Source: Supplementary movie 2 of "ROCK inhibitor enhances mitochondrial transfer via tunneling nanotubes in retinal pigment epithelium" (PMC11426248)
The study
The authors grow human retinal pigment epithelial cells (line ARPE19) in culture, treat them with Y-27632, a drug that inhibits the kinase ROCK (a regulator of the actin cytoskeleton), and examine cell shape, connections between cells and the whereabouts of mitochondria.

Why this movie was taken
It is live confocal imaging of two labelled ARPE19 populations mixed 1:1 in direct contact, with actin also shown. Green: mitochondria of one population (mito-GFP). Red: mitochondria of the other (mito-RFP), whose cells also carry the dye Cell Trace Violet (blue). Magenta: F-actin in all cells (the caption says phalloidin). A figure legend citing this movie gives the treatment as 40 µM Y-27632; when the drug was added relative to the first frame is not stated. Single panel, 287 frames; frame interval and total duration are not stated and no clock is printed. Scale bar 100 µm.

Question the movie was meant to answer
How do the shape, actin, movement and contacts of the cells behave over time in the presence of the drug, and where are the labelled mitochondria?

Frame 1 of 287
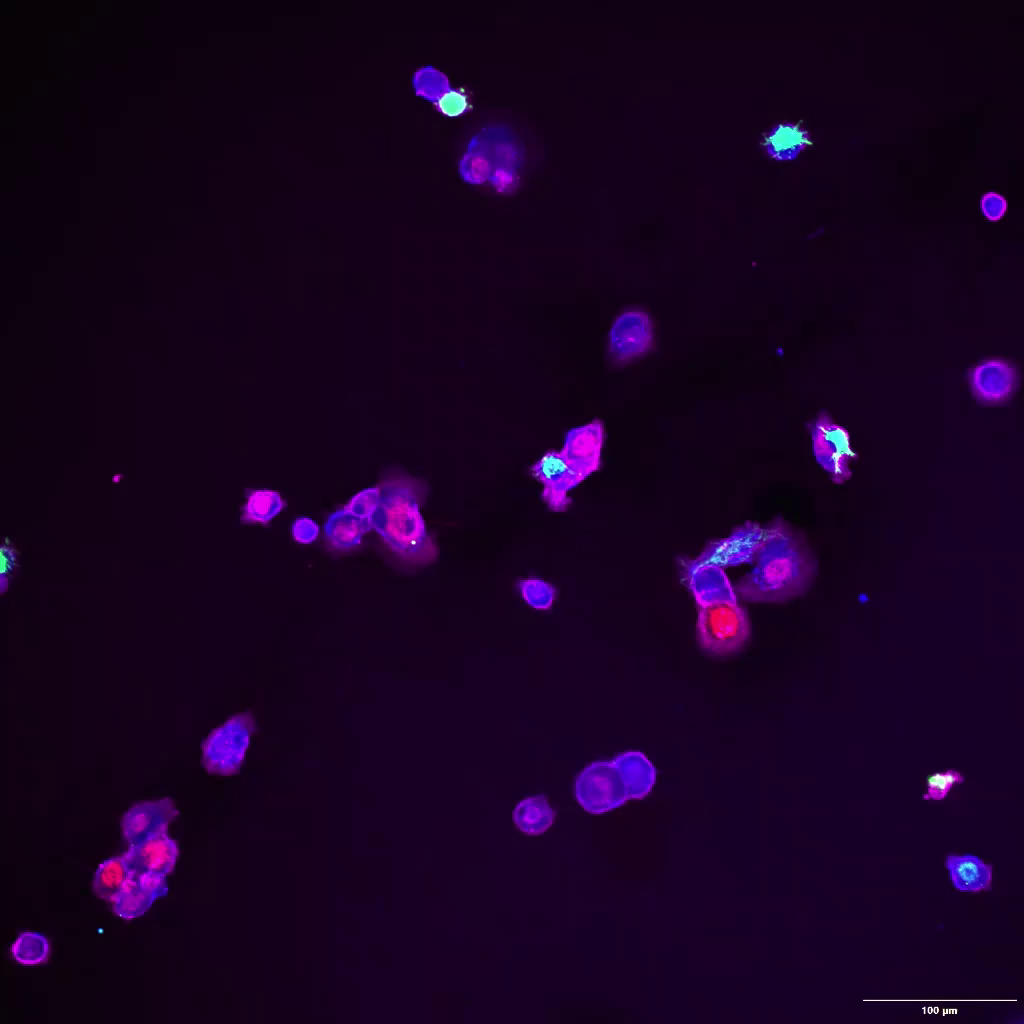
ARPE19 cells come from the retinal pigment epithelium, which normally forms a flat sheet held by adherens and tight junctions and a contractile actin belt. ROCK sustains that contractility by promoting myosin II activity, and it stabilises actin filaments through LIM kinase and cofilin. In other cells, Y-27632 relaxes the cortex, dissolves stress fibres and hampers tail retraction, often leaving long, thin processes. The experiment asks whether such processes form and link cells, and whether mitochondria enter them or cross between the two populations.

At this point the cells are sparse and compact, and no long process joins separated cells. Many are round, about 15-30 µm across, with F-actin in a smooth cortical rim, as in cells that have recently been plated; drug exposure may be equally recent, but this frame cannot tell. Others have begun to spread or sit in small clusters. Several mito-GFP cells have short, spiky edges, one of them overlapping a mito-RFP cell. One elongated cell holds a filamentous mito-GFP network while abutting a cluster that includes a strong mito-RFP cell. Mito-RFP lies mostly in cell bodies. One tiny mito-GFP speck already sits on a mito-RFP cell, so specks alone are not evidence of transfer through processes formed later. Cell Trace Violet-channel signal also appears in mito-GFP cells, so that channel alone does not identify origin.

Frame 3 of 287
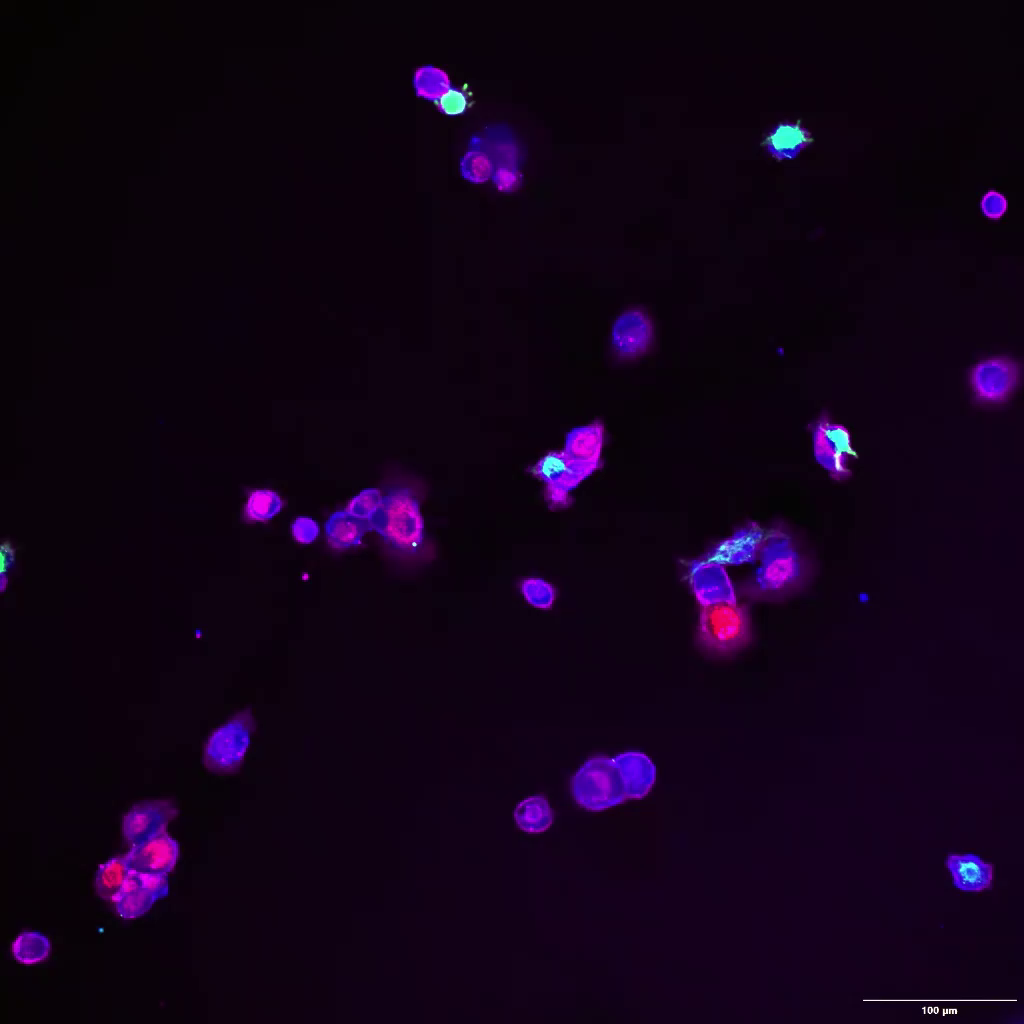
The attached cells keep their shapes and neighbours over this interval, so any effect of ROCK inhibition on their architecture is not yet advancing visibly at this pace. Round cells retain a smooth F-actin cortex, and the elongated mito-GFP cell still holds its filamentous mitochondrial network beside the mito-RFP cluster. The spiky mito-GFP cells flicker at their edges, probably as short actin-based protrusions or retraction fibres probe or remain on the substrate, but none lengthens into a bridge. Mito-RFP stays mainly in cell bodies, with no visible exchange.

The one abrupt event is the loss of a small, irregular body, about 20 µm across, with mito-GFP and F-actin signal. It is gone within one frame, without shrinking or crawling away first, so it was probably a loosely attached or dying cell, or a fragment, carried off by the medium. Small unattached particles also shift between frames, which fits fluid movement. A single loss cannot be attributed to the drug.

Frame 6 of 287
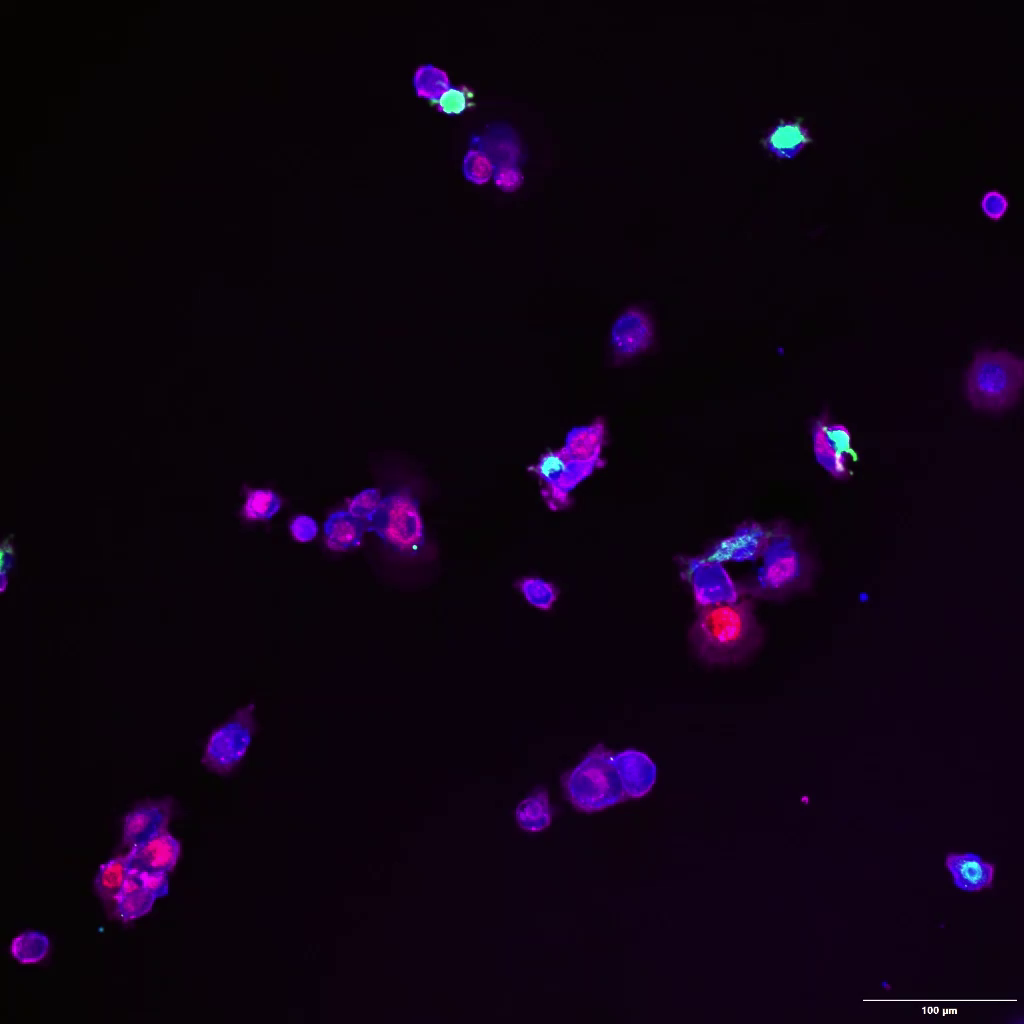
Several rounded cells are now starting to spread, pushing thin, actin-containing margins out over the substrate. The strong mito-RFP cell shows this best: a faint F-actin skirt widens around it step by step, from roughly 35 to nearly 50 µm across, while its mito-RFP stays packed in the cell body. New membrane and actin are thus advancing ahead of the mitochondria. The isolated cell beyond the mito-GFP cells also broadens, and its sharp cortical F-actin rim gives way to a diffuse margin. The larger cell of the smooth doublet and its small neighbour each put out a blunt protrusion.

Arp2/3-driven actin assembly probably powers this spreading. Lower myosin tension under ROCK inhibition could ease it, but freshly plated cells spread without the drug too. No bridge or mitochondrial exchange is visible yet. A small particle drifting steadily past the attached cells strengthens the earlier reading of fluid movement.

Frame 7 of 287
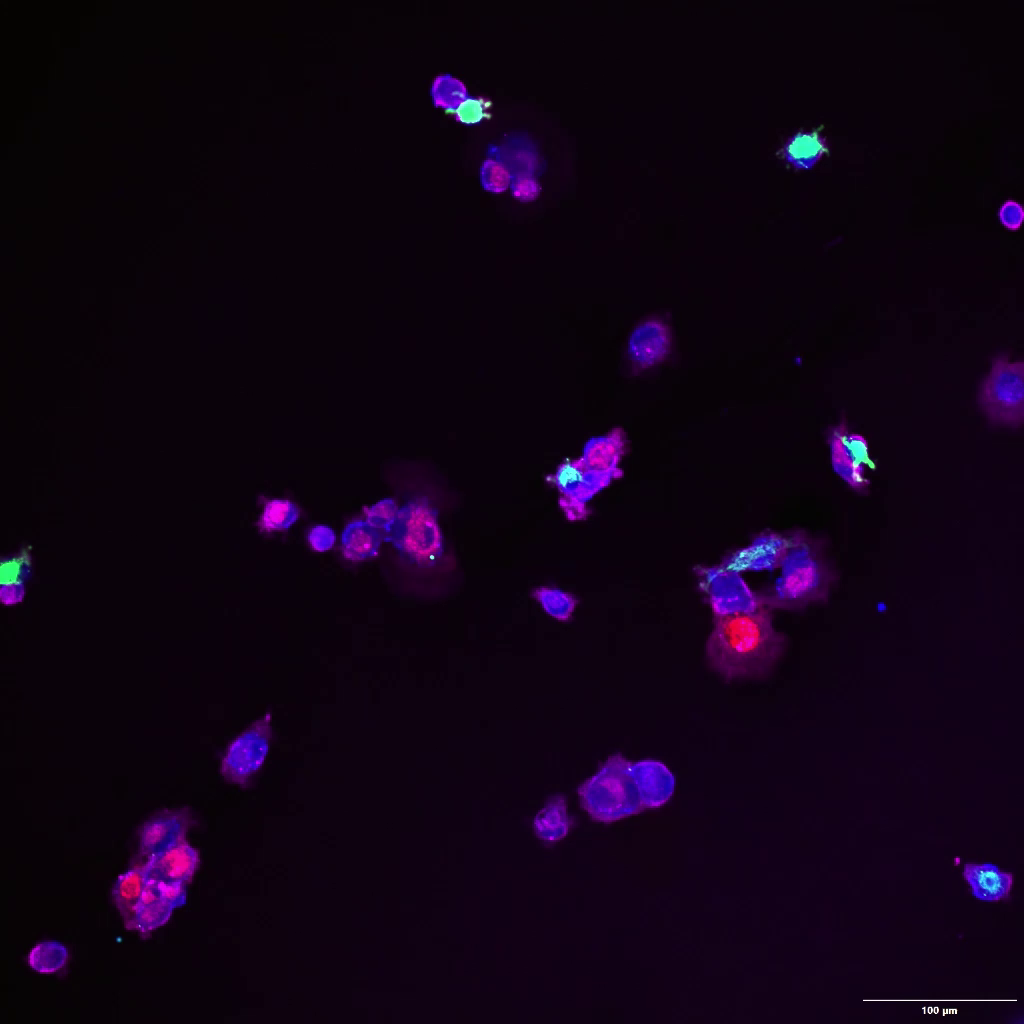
The cells keep spreading gradually, with no abrupt change in migration or contacts. Every attached cell moves by the same distance in the same direction, about 13 µm, with its neighbours unchanged. This is a shift of the field, not a migratory response to ROCK inhibition. It also brings more of a mito-GFP cell at the field edge into view, beside a rounded partner, so that contact is not newly formed.

Allowing for the shift, the strong mito-RFP cell extends its thin F-actin skirt by only a few micrometres, mostly away from its cluster, and the margin looks slightly ragged. This probably reflects continued actin assembly at the free edge, where no neighbour blocks it. Its mito-RFP remains in the cell body, and the elongated mito-GFP cell keeps its filamentous network. No bridge or exchange is visible. One small F-actin-positive particle travels about 90 µm relative to the cells, far faster than any cell here, consistent with a fragment carried by the medium.

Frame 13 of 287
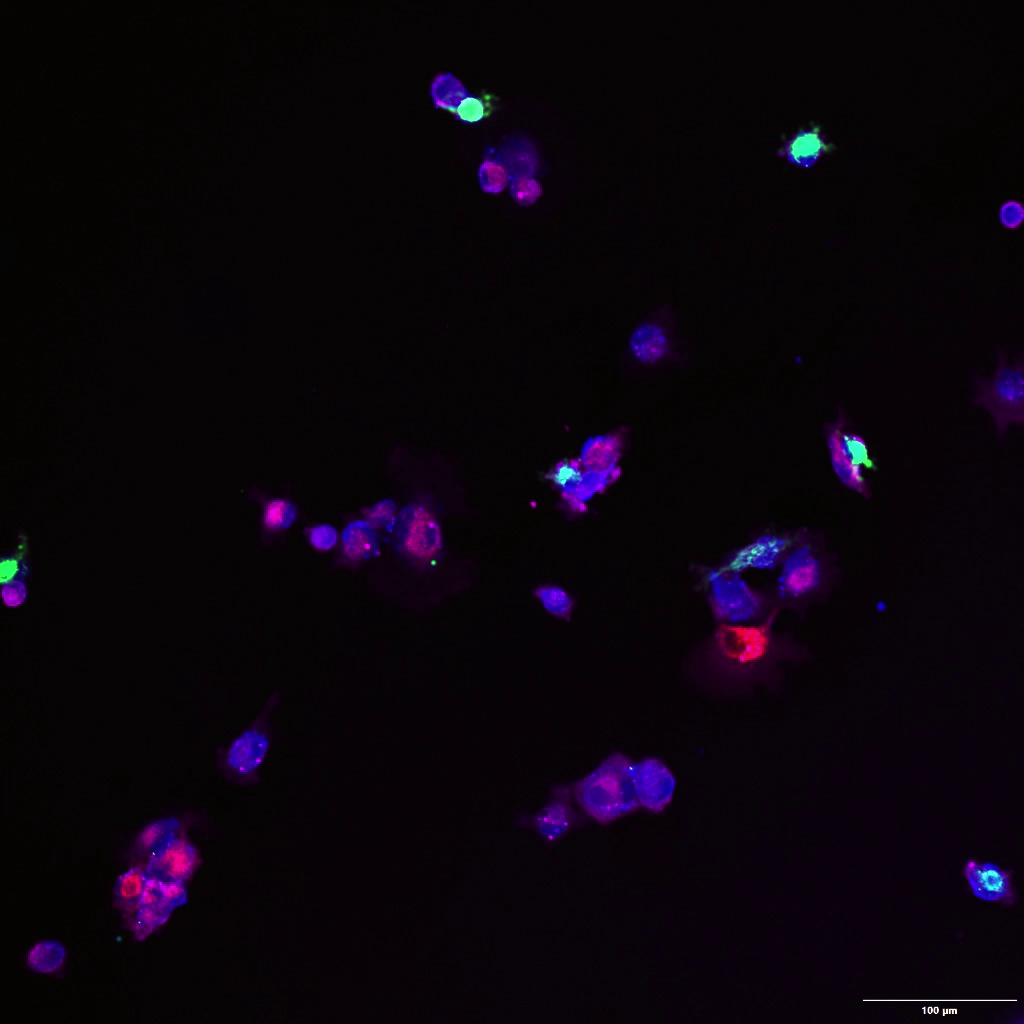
The strong mito-RFP cell is flattening rapidly: its thin, ragged F-actin skirt widens progressively from about 50 to 85 µm, mainly away from its neighbours. Its packed mito-RFP loosens around a dark oval, probably the nucleus, but stays central, so the margin still outruns the mitochondria. As the cell pulls its body away from the cluster, it keeps a thin strand, about 15 µm long, to the neighbour beyond the gap. The strand emerges late and where the two already nearly touched, so it is probably a stretched contact rather than a newly grown tube. Whether it holds mitochondria cannot be resolved, and no transfer is visible.

Elsewhere, one isolated cell lengthens a fine process, and the cell at the field edge turns star-shaped, with pointed arms between receding margins. Uneven retraction under low myosin tension could produce this, consistent with ROCK inhibition but without a control. F-actin dims as cells thin, though bleaching or focus may contribute.

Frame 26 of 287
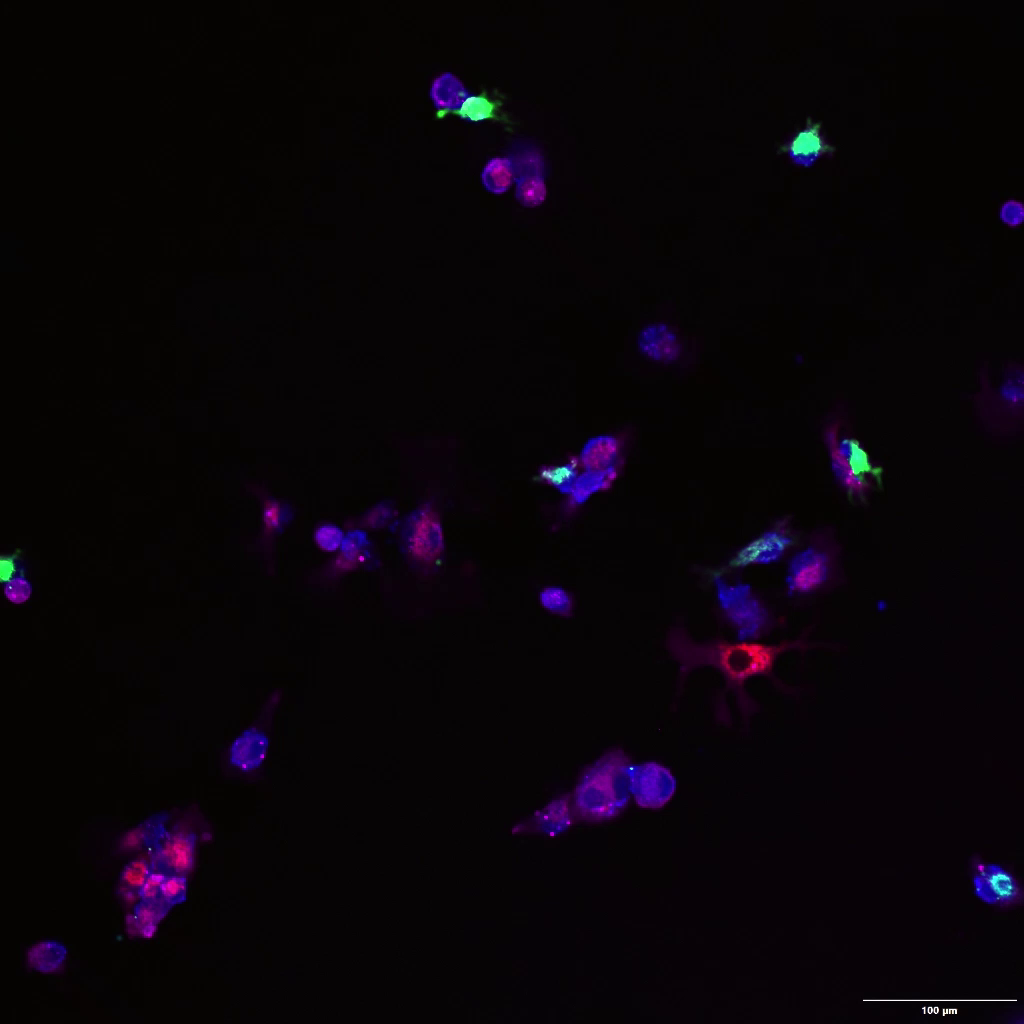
The strong mito-RFP cell turns from a broad fan into a branched, neuron-like form. Its F-actin margin first becomes lobed, then notches deepen between persisting arms, some with broad tips on narrow stalks, until the cell spans about 110 µm. The arms therefore arise largely by withdrawal of the lamella between them, with some extension at their tips. Low myosin tension under ROCK inhibition probably lets adherent regions stay out instead of being reeled in, while actin assembly continues at the tips. Mito-RFP stays around the nucleus, reaching at most the arm bases. The strand to its neighbour is no longer discernible, so it was probably a transient contact, though dimming could hide it.

Several mito-GFP cells also grow arms. One runs a process about 20 µm long along its rounded neighbour, ending in a mito-GFP-positive swelling. Mitochondria probably entered this process, but the signal remains continuous with its own cell, so this is not evidence of transfer.

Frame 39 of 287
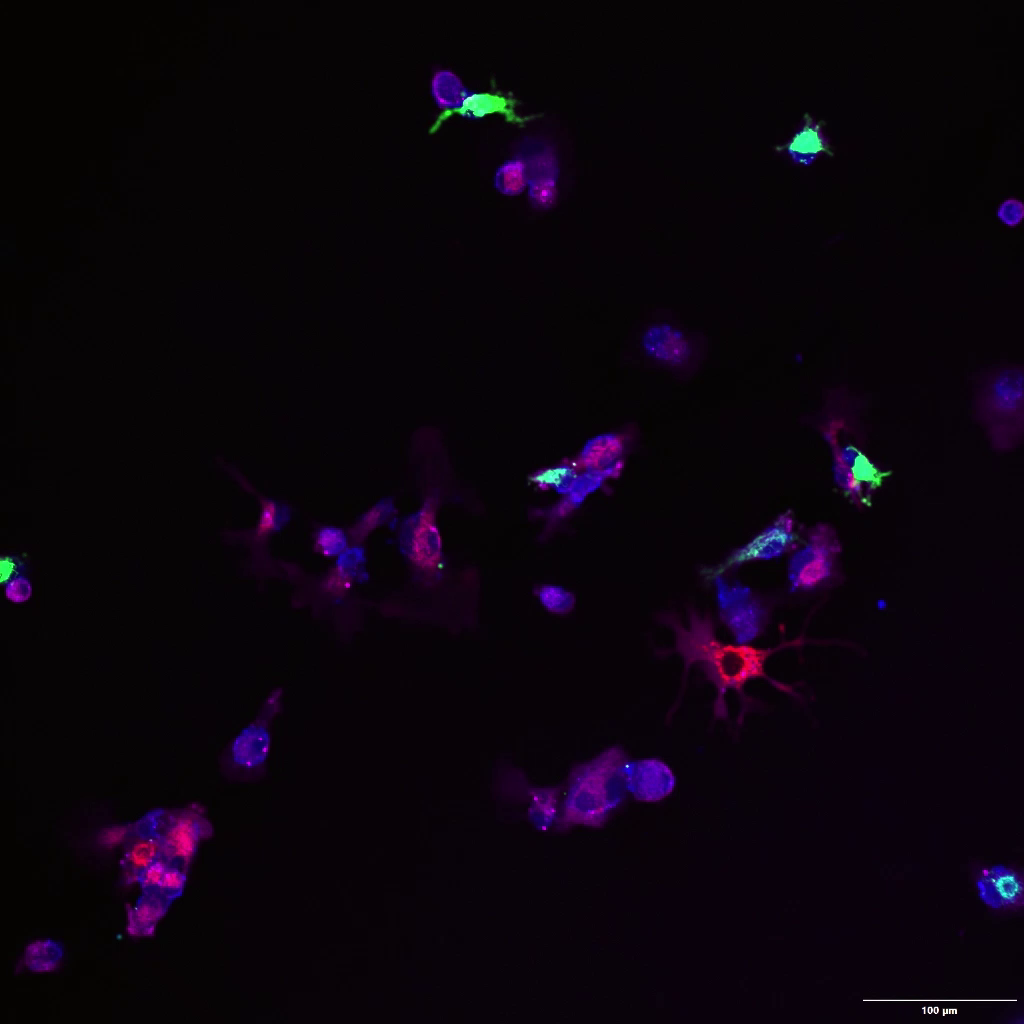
The cells now spread by elaborating arms and thin sheets while their bodies shift only slowly, as if protrusion outpaced whole-cell migration. The strong mito-RFP cell lengthens and thins its arms gradually, reaching about 135 µm across, and its remaining fan splits into spikes, while its body creeps about 9 µm. Weak myosin contraction under ROCK inhibition probably leaves these arms unretracted, though no untreated control is shown. Its mito-RFP opens into a network around the nucleus and extends into the arms, about 35 µm from the cell centre, so mitochondria are beginning to follow the cytoplasm outward. F-actin brightens across the field late in the interval, so faint arms and sheets may partly be revealed rather than new.

The mito-GFP cell beside its rounded partner stretches two opposed processes to about 65 µm tip to tip. Mito-GFP fills both, strengthening the case for mitochondrial entry, probably along microtubules. One tip approaches a nearby trio of weakly labelled mito-RFP cells, two round and one spread, but contact is unresolved and no transfer is visible. Elsewhere, in a loose group of mito-RFP cells, a star-shaped cell and its neighbours push faint sheets toward one another.

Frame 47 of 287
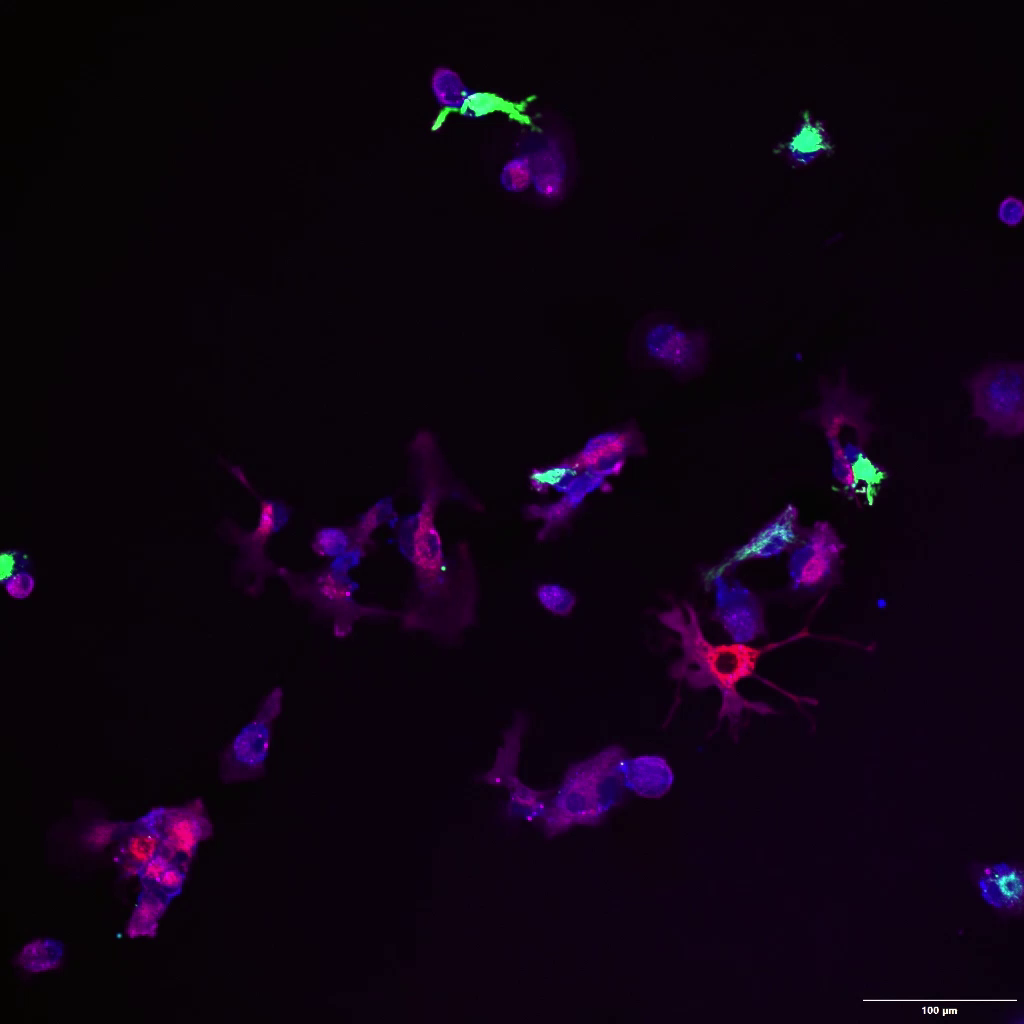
The cells keep remodelling sheets into arms while their bodies creep only a few micrometres, and neighbouring arms now begin to meet. The small cell beside the smooth doublet shows a full cycle: its faint F-actin sheet first broadens, then narrows into a bent arm reaching about 60 µm from the doublet. Actin assembly probably drives the outgrowth, and local withdrawal of the sides carves the arm. In the strong mito-RFP cell, the fan splits into thick branches, a short side twig merges back into its arm, and the long arms persist. Its mito-RFP lies around the nucleus and in the proximal arms.

Near the star-shaped cell, sheets that had approached each other are reduced to a strand about 30 µm long between two mito-RFP cells, so this link probably arose by contact and narrowing. Whether membranes or cytoplasm are continuous is unresolved. The long mito-GFP process forks at its tip as the sheet of the spread cell in the neighbouring mito-RFP trio widens to reach it; this is apparent contact or overlap, with no visible transfer.

